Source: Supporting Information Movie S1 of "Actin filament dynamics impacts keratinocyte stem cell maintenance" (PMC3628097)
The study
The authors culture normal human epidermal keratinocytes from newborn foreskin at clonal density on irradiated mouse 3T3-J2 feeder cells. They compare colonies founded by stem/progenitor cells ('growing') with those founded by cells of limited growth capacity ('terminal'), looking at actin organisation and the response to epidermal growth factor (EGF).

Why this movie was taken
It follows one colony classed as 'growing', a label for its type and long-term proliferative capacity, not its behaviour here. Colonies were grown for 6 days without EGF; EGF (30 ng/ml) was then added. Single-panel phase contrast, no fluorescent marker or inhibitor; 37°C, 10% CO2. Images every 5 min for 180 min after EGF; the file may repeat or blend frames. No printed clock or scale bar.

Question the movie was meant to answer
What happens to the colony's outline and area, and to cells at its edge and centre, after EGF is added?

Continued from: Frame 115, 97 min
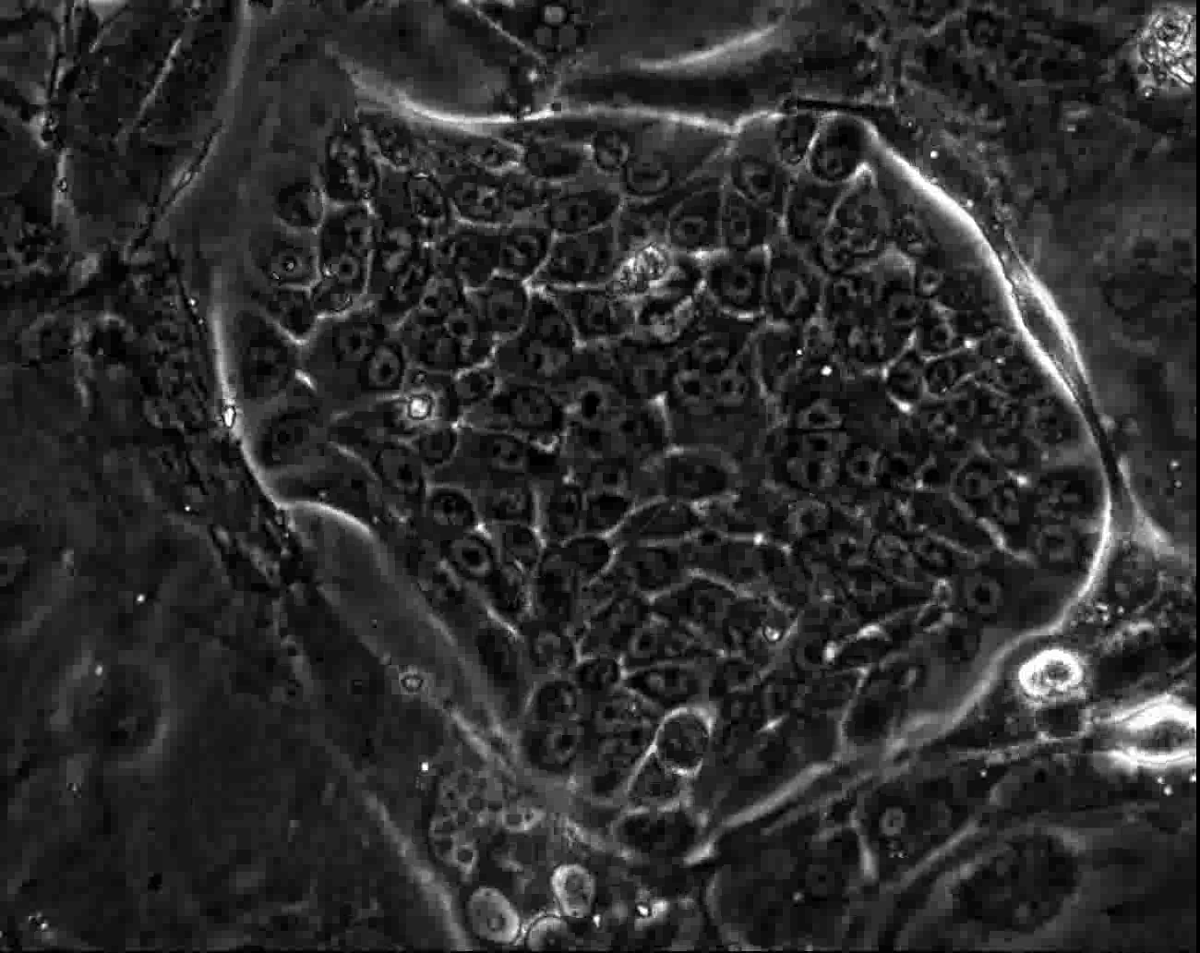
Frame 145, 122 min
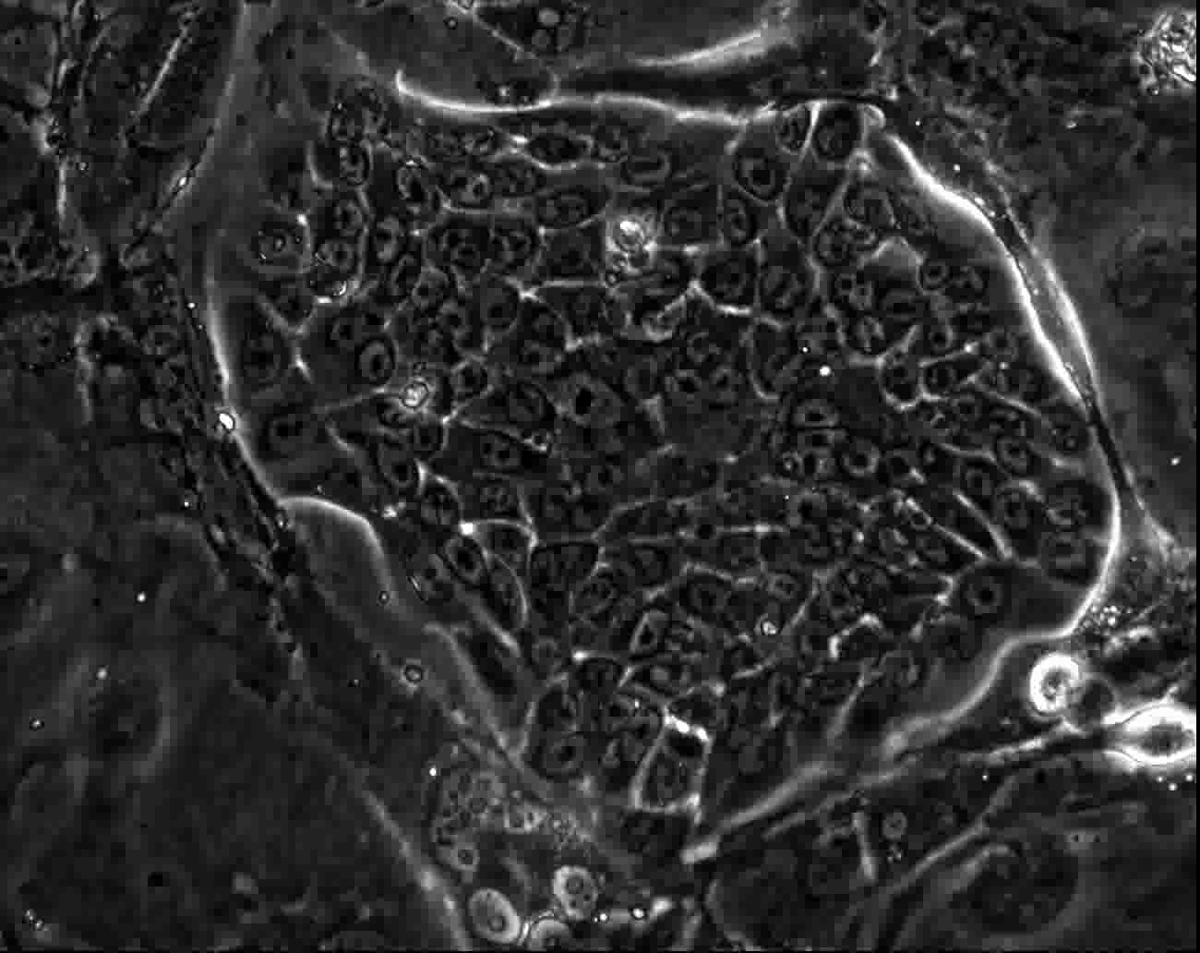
The colony keeps gaining ground while neighbouring keratinocytes raise shared borders again. The lower right arc and the thin lower-left lamella each move out by about a fifth to a third of a cell width, and the covered area reaches about 14–17% above the start. Behind the lower-right margin, two broken lines lengthen from about 105 min into straight, nearly parallel ridges that converge beside a large, flat edge cell, are strongest at about 112–117 min, and dim slightly by 122. The bright line between the two upper-right corner cells also returns by about 112 min. The earlier loss was therefore reversible, perhaps reflecting cycles of actomyosin tension or ruffling at intact junctions; neither is measured here.

At the upper right, the feeder's border moves outward faster than the colony edge behind it, so the bright strip between them widens without any retraction of the keratinocytes. The lower-right lamella persists, with a more stepped outline.

Near the bottom, the cell that rounded up at about 90 min probably divides. At 117 min its outline pinches at two facing bright points, and by 122 min a bright bar joins them, with a small dark compartment on either side. Nuclei are not resolved, so a shape change is still possible.

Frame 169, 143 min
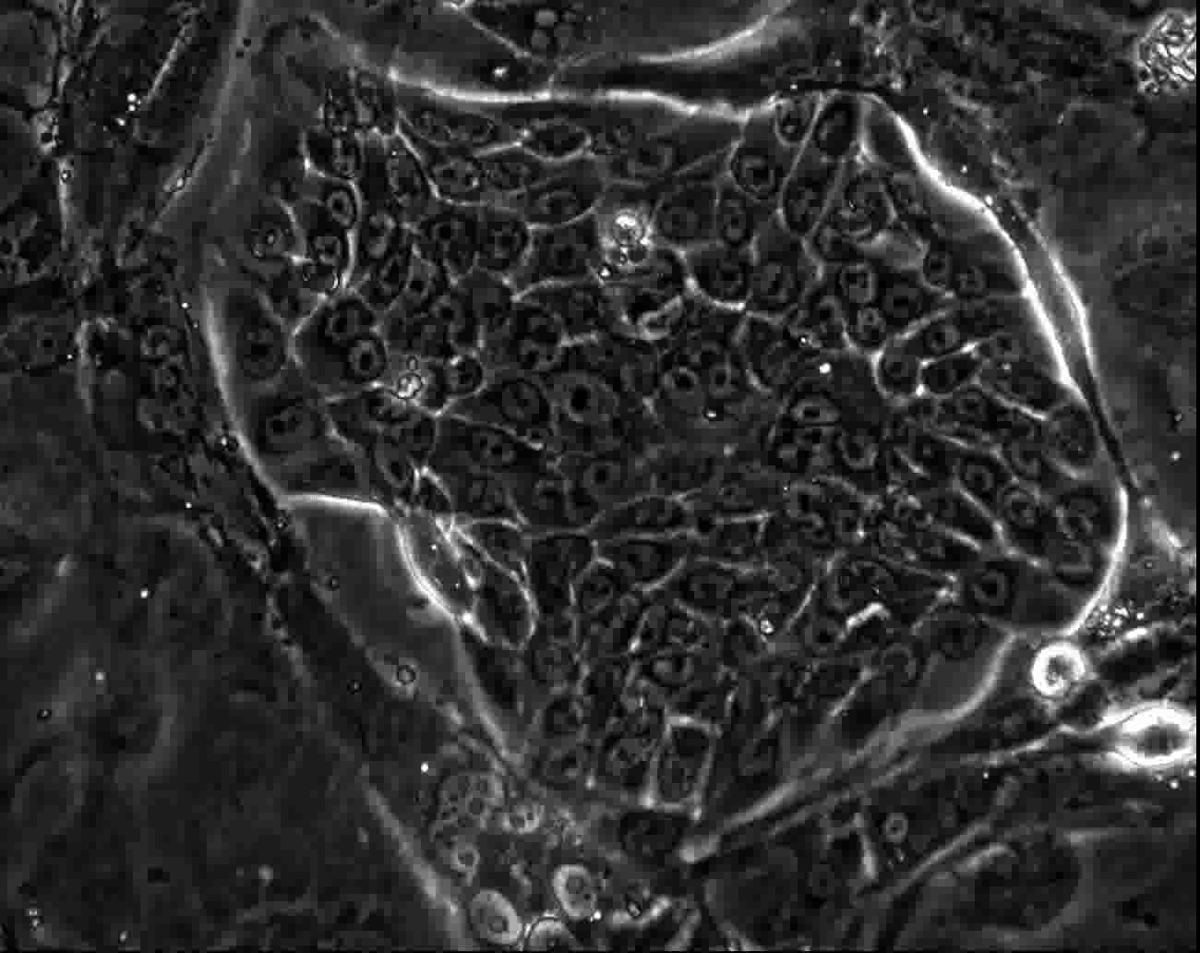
The keratinocytes on the lower-left margin abruptly contract, while the opposite side of the colony keeps spreading. A bright contact appears where this edge turns downward by about 132 min. Between the 133 and 138 min images, the thin lamella below it, which had crept out nearly a cell width since about 25 min, snaps back by about half a cell width. Its faint border becomes a sharp ridge, and the cells just behind it crowd together with bright, creased outlines. Edge cells have probably lost some grip, drawn inward and thickened, pulling on attached neighbours; early mitotic rounding of one of them could do the same.

On the right, the arc shifts outward by another small fraction of a cell width, and its junction with the lower-right lamella becomes a sharper step. Edge segments thus behave differently within one coupled border. The loss and the gains nearly cancel, so total area holds at about 14% above the start over this interval.

Inside, the paired lower-right ridges persist but thin by 143 min, while borders near the upper-left margin brighten, continuing the local cycling. No gaps open between neighbours.

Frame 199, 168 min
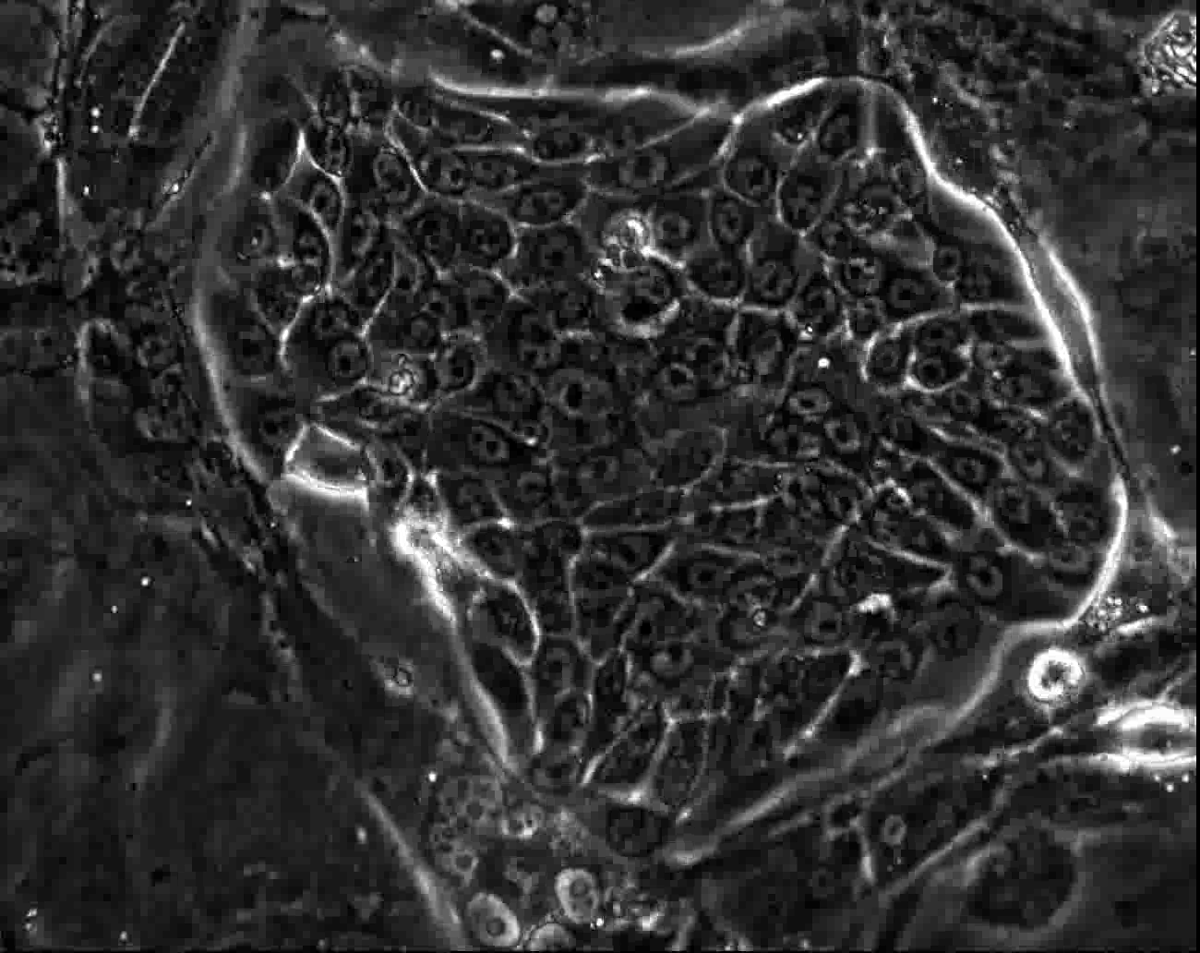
On the contracted lower-left margin, individual edge cells now change shape sharply, and the first may be dividing. A crowded keratinocyte there pulls in by 148 min and stands as a round, bright-rimmed body at about 153–158 min. It elongates along the edge by 163 and becomes an irregular, blebbing mass that narrows in the middle by 168. Rounding, elongation, then narrowing is the order expected of mitosis, and about half an hour from its first retraction is not too short: mitosis takes a median of 52 min in HeLa cells [PMC3180452]. Loss of substrate grip followed by respreading, or early death, remains possible because no chromosomes or separate daughters are resolved. The next edge cell then acquires a bright four-sided outline by 168 min.

The rest of the margin keeps spreading. At the upper-right corner, the kinked border becomes a smooth bright arc about a third of a cell width further out, and the left margin edges outward too, so the colony covers about 17–19% more than at the start. Behind the right edge, broken borders join into a long curved line reaching the margin, while borders near the top lengthen. This fits interior junctions being stretched toward an advancing edge, and the sheet stays cohesive.

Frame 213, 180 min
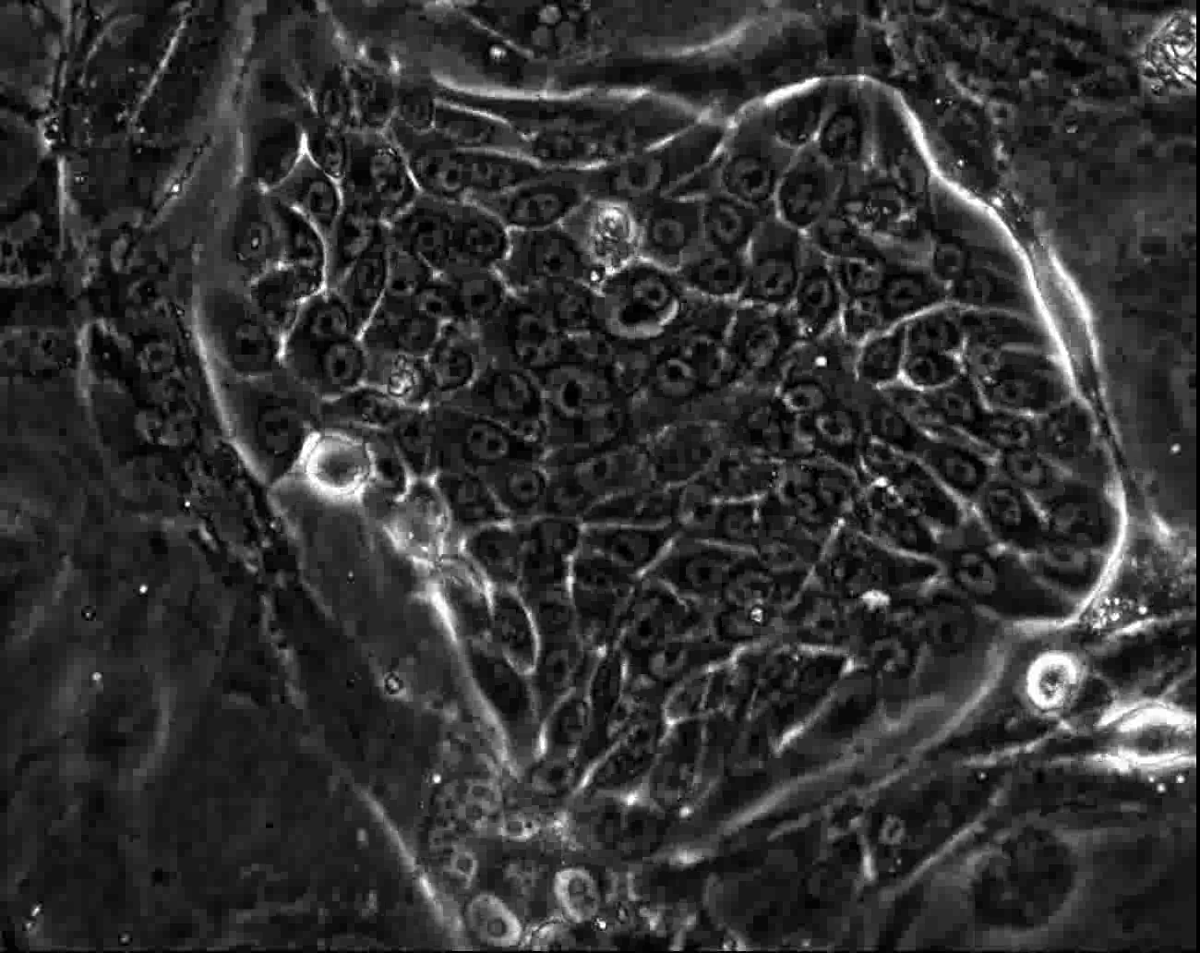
On the lower-left margin, a second edge keratinocyte rounds up as the first settles back. The four-sided cell pulls in its corners by 174 min and is a round, bright-rimmed body by 178, still tethered to the margin on its outer side. It has probably raised cortical tension and released substrate grip. Mitotic rounding fits equally well, and the movie ends too soon to decide.

The ruffled mass beside it dims over the same minutes and settles into two lobes on either side of a narrow waist, with fine folds against its neighbours. This favours recovery or completed division over early death. The lobes could be daughters, but neither shows a clear nucleus, so division is probable rather than shown. Two neighbours rounding in turn could reflect tension passed through their junction or simply two separate mitoses.

Elsewhere borders keep cycling, with a curved one brightening in the lower sheet, while the right arc holds. Three hours after EGF, the colony remains cohesive and covers about 17% more area than at the start, having spread mainly along its upper and right sides. The cells did not scatter; the whole sheet widened as they remodelled.

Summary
Keratinocytes in this clone form a mechanically coupled sheet, so net spreading depends on protrusion and substrate grip overcoming contraction at the margin. EGF is known to shift this balance through actin. In the first 10 minutes the edge was remodelled with no gain in area. By 25 min the upper and right margins had each advanced about a third of a cell width, and the colony then expanded almost steadily: about 3–5% by 41 min, 7–12% by 76 min, 14–17% by 122 min and 17% at the end. The interior widened by much the same amount, so the whole sheet stretched, not just a rim of lamella. Some feeders beside the advancing right edge were displaced, while distant feeders stayed put.

Interior cells became flatter and less crowded, while bright borders appeared, faded and returned without gaps. The lower-left edge behaved differently: it drew in at first, crept out as a thin lamella from about 25 to 130 min, snapped back by half a cell width between 133 and 138 min, and then had two cells round up in turn. A cell near the bottom rounded at about 90 min and probably divided by 122 min.

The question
After EGF the colony stays cohesive and its area rises by about 17% in three hours, unevenly. The upper and right margins move out by one to one and a half cell widths, the left margin moves out slightly and late, the lower-right rim hardly moves, and the lower-left edge ends close to where it began, with its upper part drawn in. The upper-left and bottom borders are indistinct, so the area carries an error of a few per cent. Edge cells flatten, extend or locally round up while most of the border remains continuous. Central cells flatten and shift outward with the sheet without scattering. In the companion movie of a terminal colony given EGF, the sheet instead shrinks by roughly 6%, most of it in the first minutes, so expansion is not a general effect of adding medium or of imaging. With no untreated control, pre-EGF frames or actin label, the movie still cannot prove that EGF caused the spreading or identify the actin structures.

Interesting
1. The colony spreads upward and rightward while its lower-left edge extends a lamella and then loses it in one 5-min interval. Feeder contact, matrix or a cell entering mitosis at that edge may decide where grip fails. The asymmetry is clear; its cause is a guess. Traction-force microscopy and colonies on uniform matrix without neighbouring feeders would test it.

2. Adjacent lower-left edge cells round in sequence, at about 153–158 and 178 min. The first then elongates and narrows into two lobes, so these may be independent mitoses; tension passing through their junction is the alternative. The sequence is clear; its cause has low confidence. Longer imaging with H2B and myosin reporters, plus laser cutting of the shared junction, would separate these.

3. Interior borders brighten and fade reversibly, and by 143–180 min several behind the right margin run toward that edge, which had advanced furthest together with the top. This may reflect tension aligned with spreading, or border ruffling. I am moderately sure of the pattern, less of its cause. Live E-cadherin and F-actin imaging, junction ablation, and separate Rac and ROCK inhibition would help.

